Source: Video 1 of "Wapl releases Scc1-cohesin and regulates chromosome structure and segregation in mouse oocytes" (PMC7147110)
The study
The authors delete Wapl in growing mouse oocytes, using floxed alleles and Zp3-Cre, and test what Wapl does to cohesin, chromosome structure and chromosome segregation in meiosis.

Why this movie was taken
It is the control for the live imaging of the first meiotic division. The oocyte is Wapl fl/fl without Cre, so Wapl is intact. Fully grown oocytes, arrested in prophase I at the germinal vesicle stage with IBMX, were injected with mRNA for H2B-mCherry (magenta, chromosomes) and 2×EGFP-CENP-C (green, intended to mark centromeres). IBMX was washed out 2 h after injection so that meiosis could resume. One oocyte is shown in a single panel; the grey background looks like transmitted light, but the caption does not describe it. Confocal stacks of 11 slices, 2 µm apart, were taken every 20 min with a 63× objective and chromosome tracking. Whether each frame is a projection or a single slice is not stated. No clock or scale bar is printed; some file frames are repeats.

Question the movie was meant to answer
How do the chromosomes behave and segregate during the first meiotic division in an oocyte that has Wapl?

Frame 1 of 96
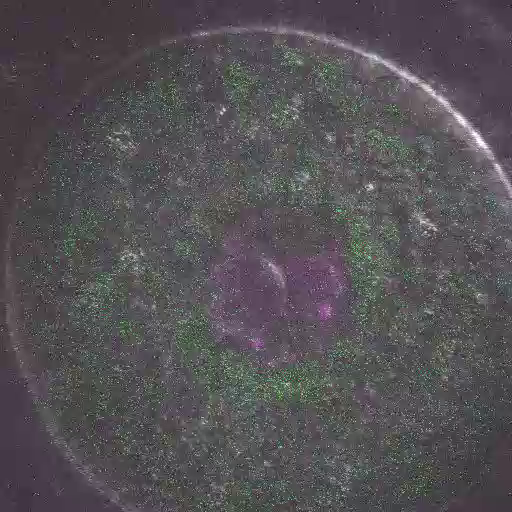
This is a fully grown mouse oocyte with intact Wapl, still at the germinal vesicle stage. Its large nucleus holds homologous chromosomes paired as bivalents, joined by crossovers and by cohesin along the sister chromatid arms. High cAMP, sustained here by IBMX until washout, keeps Cdk1 low and holds the cell in prophase I. In mouse oocytes generally, washout lets Cdk1 rise, the nuclear envelope breaks down, and a spindle forms without centrioles. Separase then cleaves arm cohesin so that homologues part, while protected centromeric cohesin keeps sisters together, and one set leaves in a small polar body. Wapl releases cohesin from DNA without cleaving it, and this control shows division with that activity present.

The nuclear envelope still appears to be a working barrier, because H2B-mCherry fills a discrete compartment near the cell centre. The curved edge within it is probably the border of the large nucleolus, and the few brighter H2B patches are probably chromatin clumps, not yet individual bivalents. EGFP-CENP-C marks no clear centromeres; the faint signal lies in the cytoplasm, especially around the nucleus, and could be newly translated protein awaiting import or autofluorescence. Both reporters are probably still accumulating from the injected mRNA.

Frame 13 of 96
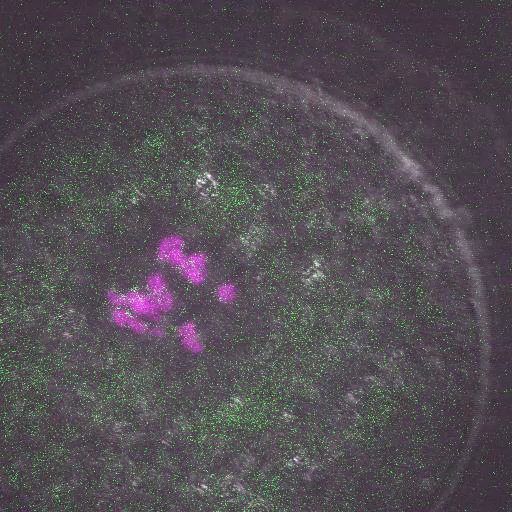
The oocyte has resumed meiosis: its nuclear envelope has broken down and its chromosomes have condensed. At first the nucleus persisted, with diffuse H2B-mCherry around a complete round nucleolus, which supports the earlier reading of the curved edge. Then the H2B-filled compartment and the nucleolus disappeared together, as expected once Cdk1 activity rises and dismantles lamina, pores and nucleolus.

H2B now lies almost entirely on chromosomes. Irregular clumps, some drawn out into strands, have resolved into compact bodies; the smaller, separate ones are probably single bivalents. Compaction, probably driven by condensin, and continuing H2B-mCherry synthesis could both explain the stronger signal. The bivalents remain loosely scattered away from the cortex, without a metaphase plate, so this is prometaphase. The less granular cytoplasm around them may be an assembling spindle excluding organelles, but microtubules are unlabelled. EGFP-CENP-C shows only speckles over the chromosomes, not clear centromere pairs.

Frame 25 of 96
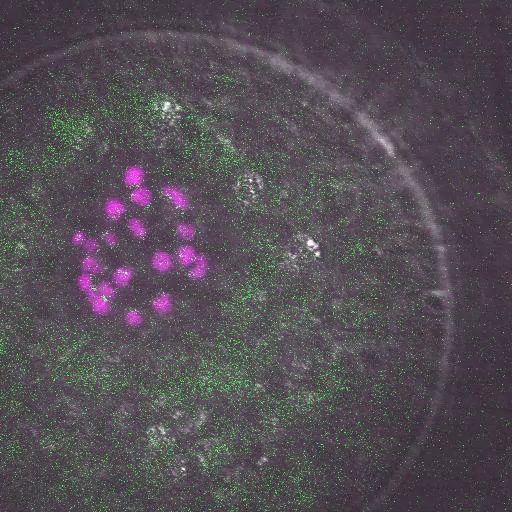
The oocyte is in prometaphase I, and its bivalents have separated from one another and spread through a wider, rounded territory. The clumps loosen first, the tight cluster on one side last, and most bodies are distinct about halfway through the interval; afterwards the group mainly widens. I count about 19 compact H2B bodies, close to the 20 bivalents of a mouse oocyte. Separated homologues would give up to 40, so crossovers and arm cohesion are probably still holding each pair together while Wapl is present.

In other mouse oocytes, a ball of microtubules pushes bivalents outward to its surface, helped by chromosome-arm kinesins, before they form a belt. That probably explains this spread, and the larger granule-poor zone around the chromosomes fits it, though microtubules are unlabelled. No metaphase plate has formed, and the chromosomes remain away from the cortex. EGFP-CENP-C now gives specks at the edges of some bivalents, possibly centromeres, but not clear pairs.

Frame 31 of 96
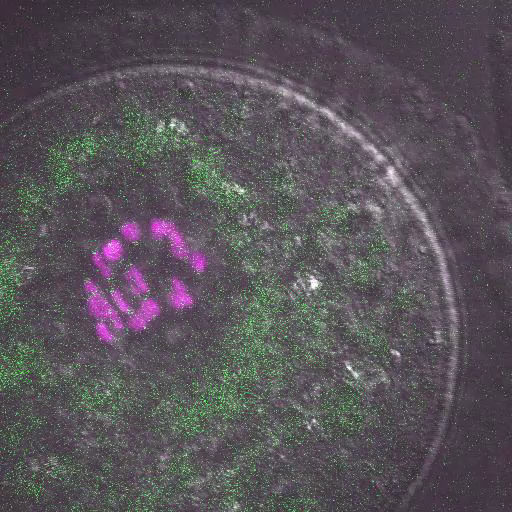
The bivalents are beginning to share an orientation, which suggests that the ball of microtubules is becoming a bipolar spindle. They first shift while staying mostly rounded; then several lengthen, and by the end many lie as nearly parallel rods. Homologous kinetochores pulled toward opposite poles would stretch a bivalent this way, with arm cohesion beyond the crossovers resisting the pull. The rods' long axis is therefore probably the spindle axis, although bivalents turning side-on could add to the apparent lengthening.

The group has also drawn in somewhat, with several bodies along its rim around a sparser middle. In other mouse oocytes, bivalents form a belt around the spindle before congressing, and this could be such a belt seen obliquely. Overlap now prevents a reliable count, but I see no two separating sets, so homologues are probably still joined. This remains prometaphase I, without a metaphase plate, and the EGFP-CENP-C specks are too faint to confirm biorientation.

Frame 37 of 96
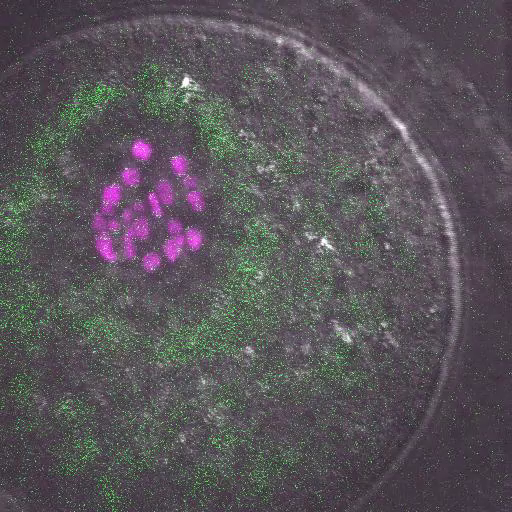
The oocyte is still in prometaphase I, and its bivalents are being rearranged rather than settling onto a plate. The parallel rods first redistribute into the sparse middle. A short row of near-parallel rods then forms with stragglers on both sides, and it breaks up into a mixture of rounder bodies and short rods in a group of about the same size.

The shared orientation is weak throughout, barely above what chance alignment of 20 bodies would give, but it is not lost: its axis turns gradually, by roughly 30° over the hour. A young bipolar spindle that is turning would explain this better than one that forms and collapses. In other mouse oocytes, early kinetochore attachments are unstable, and Aurora B/C kinases help release incorrect ones, so bivalents stretch, relax and try again; that may add to the rearrangement here.

About 20 H2B bodies can be counted again, so homologues are probably still joined with Wapl present. The group stays about as far from the closest cortex, so there is no sign of spindle migration. EGFP-CENP-C still shows no clear centromere pairs that could reveal attachment.

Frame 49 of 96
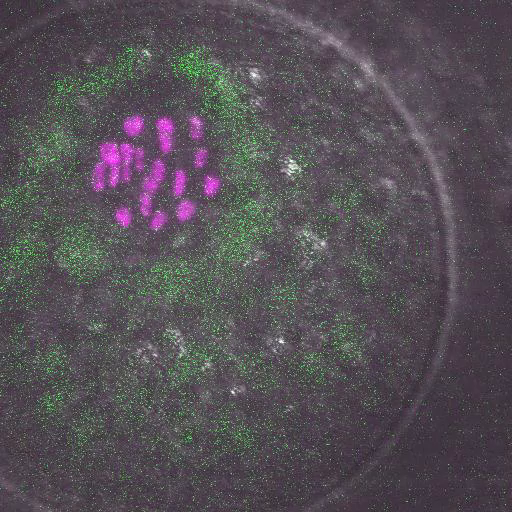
The bivalents are coming under tension along a common axis, so a bipolar spindle is probably becoming established. From the mixture of rounder bodies and short rods, a few rods lengthen first; more follow, and by the end most of the central bivalents lie nearly parallel. The shared orientation, weak before, is now clear in one image after another for more than three hours of file time, and its axis keeps nearly the same direction, continuing the slow turn seen earlier. That strengthens the bipolar reading.

Several rods look two-lobed, as expected if homologous kinetochores pull toward opposite poles while arm cohesin beyond the crossovers holds the pair together. The two small bodies repeatedly seen in line at one edge may be one such stretched bivalent. Rounder bodies at the margins may be less stretched or seen end-on.

The bivalents remain spread along the probable spindle axis, without a plate, so this is still prometaphase I. Overlap limits counting, but no two sets are parting. The group shows no clear approach to the cortex. EGFP-CENP-C specks over the chromosomes have faded and resolve no kinetochores; the signal surrounding the spindle region could be autofluorescence from clustered mitochondria.

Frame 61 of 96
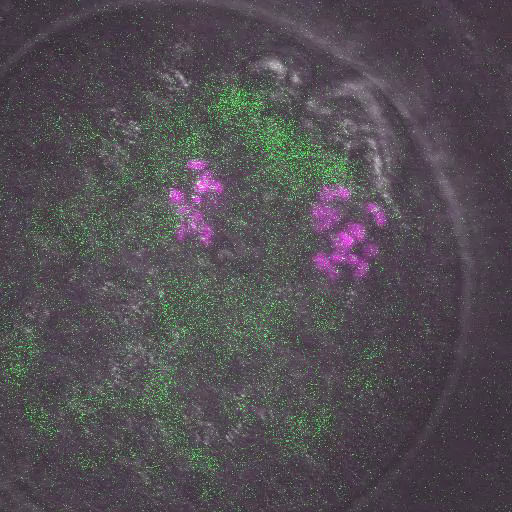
The oocyte has entered anaphase I: its homologues have parted into two sets with a wide gap between them. The stretched bivalents first turn together, by about 60° within an hour, then crowd into an irregular plate with at least one straggler that later joins the mass. The sets then separate along roughly the direction the rods had turned to face, which strengthens the bipolar-spindle reading.

Separation is abrupt, occurring between successive images 20 min apart after slow alignment. That fits a switch: in other mouse oocytes, APC/C destroys securin and cyclin B1, and separase cuts Rec8 along the arms while centromeric Rec8 survives. With Wapl present, no H2B lies in the gap between the sets in the one image that catches it, though a brief laggard could be missed and overlap prevents counting.

During alignment the chromosomes also moved toward one side of the cortex. Neighbouring granules moved and turned the same way, so the cytoplasm or whole oocyte probably turned as well. Actin-driven spindle migration probably contributes, and in other mouse oocytes cortical actin also drives cytoplasmic streaming that pushes the spindle outward [PMC6959240]. One set now lies nearer the surface, where ruffling and a bulge suggest polar body formation, but no closed polar body is visible. A few EGFP-CENP-C specks return on the sets, without resolving centromere pairs.

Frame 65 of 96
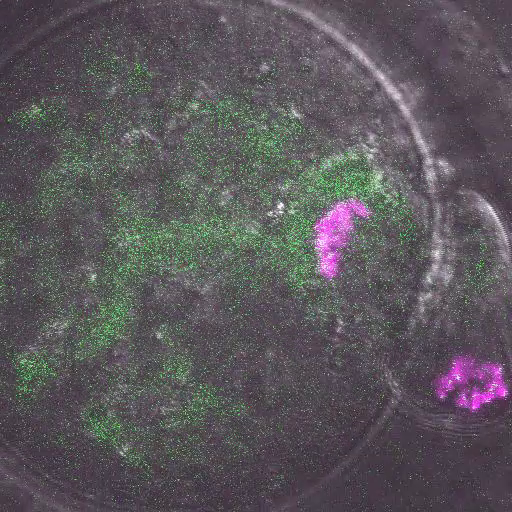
The oocyte has divided asymmetrically, placing one set of homologues in a first polar body and keeping the other. The polar body appears abruptly, already bulging beyond the oocyte's outline with its H2B-mCherry set inside. The boundary between the two cells then becomes clearer, probably as an actomyosin furrow closes around the spindle midzone, although abscission cannot be judged.

No H2B lies across the division plane, so this Wapl-containing oocyte completes segregation without a visible bridge or lagging chromosome. EGFP-CENP-C specks stand out again on both sets, and in the retained set they lie mostly on the side away from the polar body. Centromeres leading toward the spindle pole with arms trailing would give this, although brighter EGFP background on that side may add to it. Whether sisters remain joined by centromeric cohesin is not resolved.

The retained set packs into a compact band and now lies closer to the cortex, which probably primes a second asymmetric division. In other mouse oocytes chromosomes are most tightly gathered, and partly decondense, in a short interkinesis about 40 min after anaphase onset [PMC6680117]; the packed band fits that stage, with no sign of a nucleus. The polar body's set forms an open ring, then moves sideways and rounds up, perhaps as the spindle remnant turns.

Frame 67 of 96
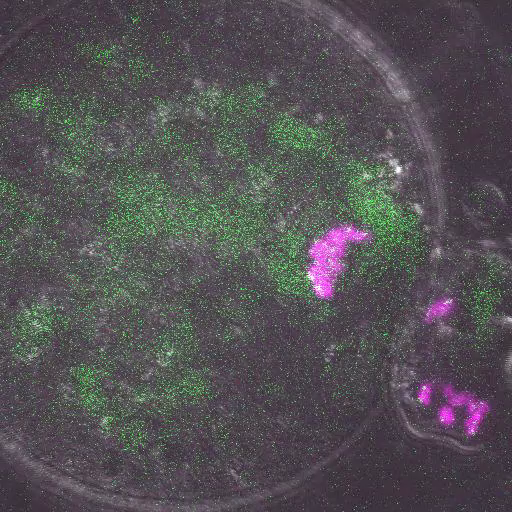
The two sets of homologues now behave differently: the oocyte keeps its set together, while the polar body's set comes apart. The open H2B-mCherry ring breaks into several compact bodies, one lying well away from the rest near the boundary with the oocyte. The change appears in a single step, as the polar body's outline also reshapes. Its chromosomes have probably lost a spindle that held them together, and cortical contractions may scatter them further. Some H2B may also have left the imaged depth, so the pieces cannot be counted.

The isolated body seems to lie on the polar body side, so I would not call it a lagging chromosome, although the indistinct membrane there leaves its side uncertain.

The retained band stays packed and slightly curved, with no sign of a nucleus reforming. This fits a brief interkinesis leading directly to meiosis II, but does not show a metaphase II plate. EGFP-CENP-C specks remain on the retained band and on some polar body chromosomes, probably centromeres, but they are not separate enough to tell joined sisters from single chromatids.

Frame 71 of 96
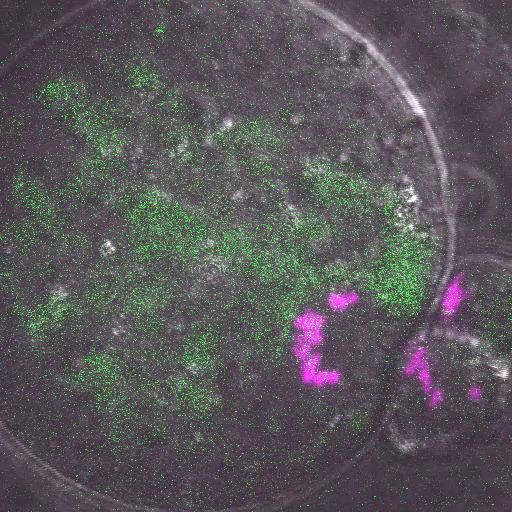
The oocyte is now loosening its retained set, probably as it enters prometaphase II. One compact body first projects from an end of the H2B-mCherry band. In the next step the band opens into a lumpy C, with one piece clearly detached and the hollow facing the polar body. The pieces stay compact and no nucleus reforms. Chromosomes being spread by a new mass of microtubules would explain it, and the granule-poor zone inside the C fits, though a remnant of the first spindle could also lie there, or a ring-like set may be turning toward the viewer. The pieces are presumably dyads, sisters joined by centromeric cohesin, but H2B does not resolve this, and the EGFP-CENP-C specks, still present as the first body projects, fade as the band opens.

The isolated body now lies clearly outside the oocyte, which supports placing it on the polar body side. A membrane-like boundary appears between it and the other polar body chromosomes, so the polar body may be folding or fragmenting; a true division cannot be judged. Its chromosomes remain scattered.

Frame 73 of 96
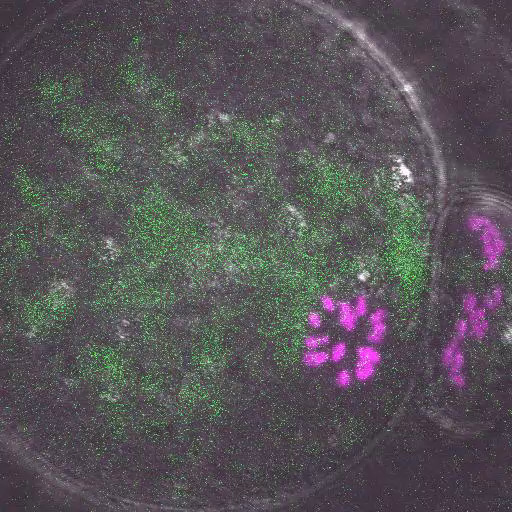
The oocyte's retained homologue set has come apart into separate, still compact chromosomes about two hours after anaphase, so the oocyte has entered meiosis II with no nucleus reforming in between. In one abrupt step the C-shaped band becomes a rosette filling the former hollow. The rosette is about as wide as the band was long, so a disc-like set that turned from edge-on to face-on would look the same as chromosomes spreading around new microtubules. In other mouse oocytes, prometaphase II begins as chromosomes individualise, without an equatorial belt [PMC6680117]. Many bodies point outward like spokes, as chromosome arms do around a spindle seen down its axis, though microtubules are unlabelled.

I count about 11 to 14 bodies, several clearly merged. That fits 20 overlapping dyads with sisters still joined, as protected centromeric cohesin would allow, but overlap and unresolved EGFP-CENP-C prevent proof.

The polar body now shows a smoother outline, and the internal boundary is no longer visible, which favours folding over the fragmentation I considered. More of its H2B is in view, in dimmer, elongated clumps, so some chromosomes had probably lain outside the imaged depth.

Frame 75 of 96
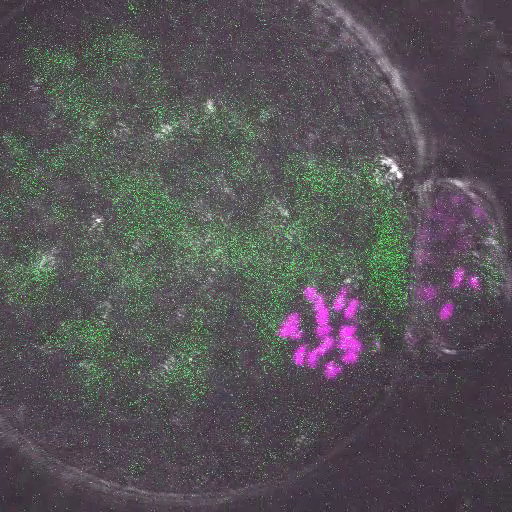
The oocyte's chromosomes change neighbours while staying condensed in a disc of similar size. The spoke-like rosette has become less regular: several bodies now line up end to end through its middle, and others merge on the polar body side. In prometaphase II, early kinetochore attachments and pushing on the arms could reshuffle them this way, though a tilting spindle would also change the view. If the set is seen down the spindle axis, how far it has aligned along that axis is hidden, so a forming metaphase II plate cannot be excluded. Overlap again prevents counting dyads. The group stays about as far from the polar body boundary as before.

The polar body changes more. Its outline is shorter and rounder, and its elongated H2B clumps give way to a few compact bodies plus faint, diffuse H2B-mCherry with dim patches through one half. Some chromatin may be decondensing or breaking down, as first polar bodies often degenerate in mice, but chromosomes moving out of focus could produce the same haze. There is no clear rim to show a re-formed nucleus.

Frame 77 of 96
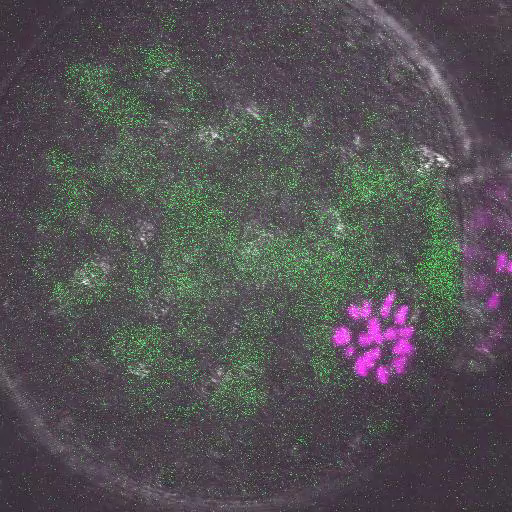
The oocyte holds its dyads in a compact round disc while they keep changing neighbours, so it is in late prometaphase II or an early metaphase II whose plate is seen down the spindle axis. The end-to-end row breaks up in a single step, leaving a rounder group with short rods fanned around its rim and a branched cluster in the middle. I count about 15 bodies, several merged, which fits 20 dyads better than free sister chromatids, so centromeric cohesion is probably intact with Wapl present. EGFP-CENP-C still cannot test this.

Arms pushed outward around a spindle while kinetochores attach could produce this radial pattern, and so could a plate seen end-on. In other mouse oocytes, chromosomes finish congressing about 2.5 h after anaphase I onset [PMC6680117], and this oocyte has reached about that time, so a plate is plausible. The chromosomes have shifted along with the whole oocyte and stay about as far from the polar body boundary, so the spindle has not migrated.

The polar body is now cut off by the field edge, but its visible part keeps both compact bodies and faint H2B-mCherry patches, with no clear nuclear rim.

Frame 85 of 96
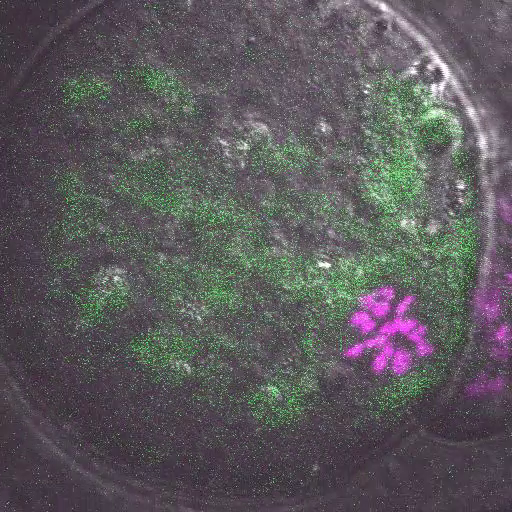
The oocyte holds its dyads condensed in one group of nearly constant size, while individual dyads keep moving inside it. Midway, they separate well enough to count about 15 to 17 bodies, several still merged, around a short central row. That row then breaks up, and by the end spoke-like rods surround a branched cluster. No bodies scatter into the cytoplasm, so sisters are probably still joined with Wapl present, though EGFP-CENP-C still resolves no centromeres.

A disc that keeps its size through several 20 min steps makes a belt or young metaphase II plate seen down the spindle axis more plausible than before. The continued reshuffling argues against a settled one, and unlabelled microtubules leave this open. The group stays about as far from the polar body boundary, so the spindle is probably held near the cortex.

In the polar body, H2B-mCherry now lies mostly in blurred patches with few compact bodies. Chromatin breakdown or decondensation remains possible, but so does movement out of focus.

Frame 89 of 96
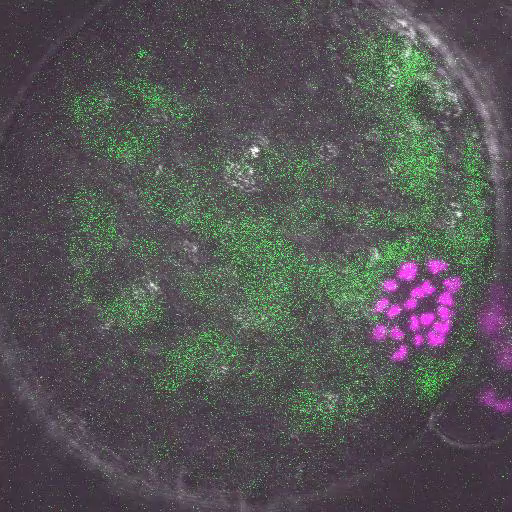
The oocyte's dyads have now come apart well enough to test sister cohesion: I count about 19 separate or barely touching H2B-mCherry bodies, close to the 20 dyads expected and far below the 40 of fully separated sisters. With Wapl present, the cohesin protected at centromeres in meiosis I is therefore probably still holding sisters together, although EGFP-CENP-C cannot confirm it and some bodies may overlap in depth.

The branched cluster and its spokes first break into a blockier group with small gaps; the bodies then become rounder and spread through a slightly larger territory. Rods turning end-on to the view could explain the rounding, as could relaxed tension or further compaction. Spreading bodies across the middle argues against a simple belt, while a loose, young plate seen down the spindle axis remains possible. The group stays near the cortex.

In the polar body, one H2B patch stays diffuse and rounded, without a nuclear rim that would indicate a rebuilt nucleus.

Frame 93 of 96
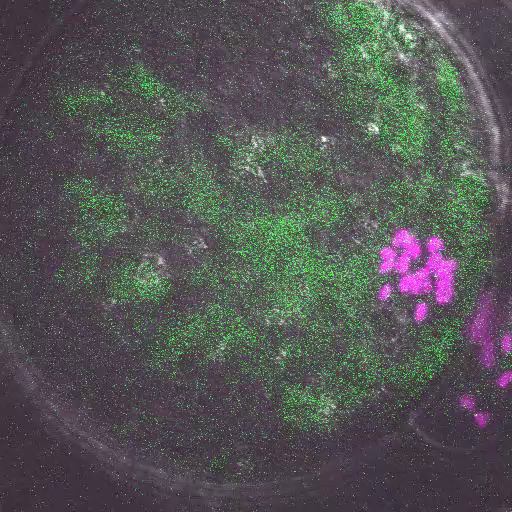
The oocyte's dyads draw together without parting into two sets, and whether they form a metaphase II plate still cannot be judged from this view. They first stay rounded while merging on the polar body side. In the last step they join into a few blocks, and a few bodies, including two separate ones, look longer, but the group shows no shared orientation beyond chance. A spindle tilting out of end-on view would lengthen and overlap the bodies like this, and shifting attachments could contribute.

The group also slides along the cortex relative to the polar body, so it is less fixed than I described. A zone poor in cytoplasmic signal beside it may be part of the turning spindle, but microtubules are unlabelled. Merging prevents a count, and no two sets part, so there is no sign of anaphase II.

In the polar body, several compact H2B bodies are again visible beside the diffuse patch, so focus probably explains part of the earlier haze.

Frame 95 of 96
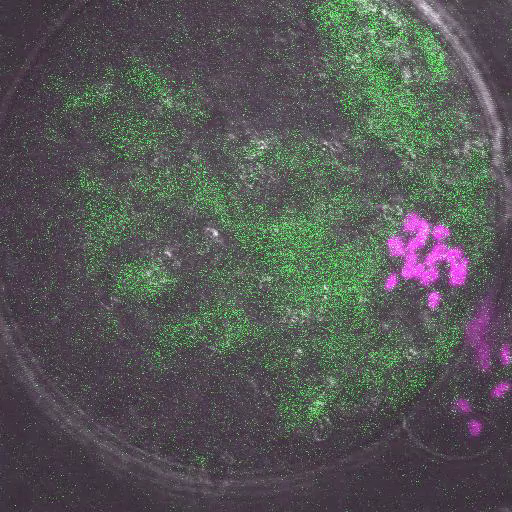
The oocyte keeps its dyads condensed and together as the movie nears its end, with no sign of anaphase II. The merged blocks open into bent chains with gaps between them, and one of the two separate bodies becomes rounder. No shared orientation appears; shifting attachments or a tilting spindle remain possible. Overlap prevents a count, but no set parts, as expected if centromeric cohesion persists with Wapl present. Mouse oocytes normally wait at metaphase II for fertilisation, held by Emi2 inhibition of APC/C. Nearly six hours after anaphase I, long past the usual time of alignment, a compact set near the cortex fits that arrest, but neither the plate nor the spindle is shown from the side.

The group again moves along the cortex away from the polar body, keeping its two outlying dyads in place. Cytoplasm nearer the cortex seems to shift the same way, so flow or turning of the oocyte could carry the whole spindle.

The polar body keeps its diffuse H2B patch and scattered compact bodies, so its chromatin shows no further breakdown.

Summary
An oocyte must part homologues while keeping sister chromatids together. Crossovers and arm cohesin join each bivalent. In other mouse oocytes, separase cuts arm cohesin at anaphase I while centromeric cohesin is protected; Wapl releases cohesin without cutting it. Each image fills two file frames, so the 48 images, 20 min apart, cover about 15.7 h if none was left out. The nucleus was intact until frame 5 and had broken down by frame 7, about 1 h in. About 19 to 20 compact H2B bodies, probably bivalents, were countable at frames 25 and 37. A weak shared orientation at 31 to 37 became clear from about 39 and held through 51. The rods then turned together, crowded into an irregular plate nearer the cortex and had separated by 61, about 9 h after nuclear breakdown. By 63 one set lay in a polar body. The oocyte's set stayed packed as a band, opened by 71 and showed separate chromosomes by 73, with no nucleus re-forming. About 19 bodies were countable at 89. The set then stayed a compact disc near the cortex until 95, with no anaphase II. It was probably seen down the spindle axis, so a metaphase II plate is plausible but not shown.

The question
The movie answers this partly. With Wapl present, bivalents stayed joined through a long prometaphase, aligned roughly and parted into two sets between two successive images. Frames 61 to 65 show no H2B bridge or laggard, whereas the study's Wapl-deleted oocyte (Video 2) shows H2B bodies apart from the main masses at this stage. Only one image catches anaphase, so a brief laggard could be missed. The isolated body at 67 later lay on the polar body side. Frame 89's count, near 20 rather than 40, suggests that sisters remained together. EGFP-CENP-C gave specks on chromosomes in early prometaphase and again at 61 to 69, but never resolved centromere pairs, so equal segregation and sister cohesion are not proven. One control oocyte cannot show what Wapl itself contributes.

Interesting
First, the two chromosome sets diverged. From frame 67 the polar body's chromosomes scattered, and some H2B later looked diffuse, while the oocyte's set stayed together. The polar body may lose its spindle and Cdk1 activity. The scattering is clear; chromatin breakdown is uncertain because focus changed. Labelled tubulin, a Cdk1 sensor and deeper stacks would test this.

Second, the bivalents' common axis turned by about 40° between frames 31 and 49 and by about 60° more by 55, while surrounding granules and the EGFP-channel pattern turned the same way by less. The oocyte or its cytoplasm may carry the spindle, with the spindle turning further on its own as it approaches the cortex. I am fairly sure of the turning, not of its cause. Labelled microtubules and a cortical landmark, with and without actin inhibition, would separate these.

Third, signal in the EGFP channel surrounded the nucleus at frame 1 and the chromosome region at 37. It may be autofluorescence from mitochondria, which surround the first meiotic spindle in other mouse oocytes [PMC6959240], or unbound reporter. The pattern is clear, its identity is not. Uninjected oocytes and a mitochondrial dye would decide.

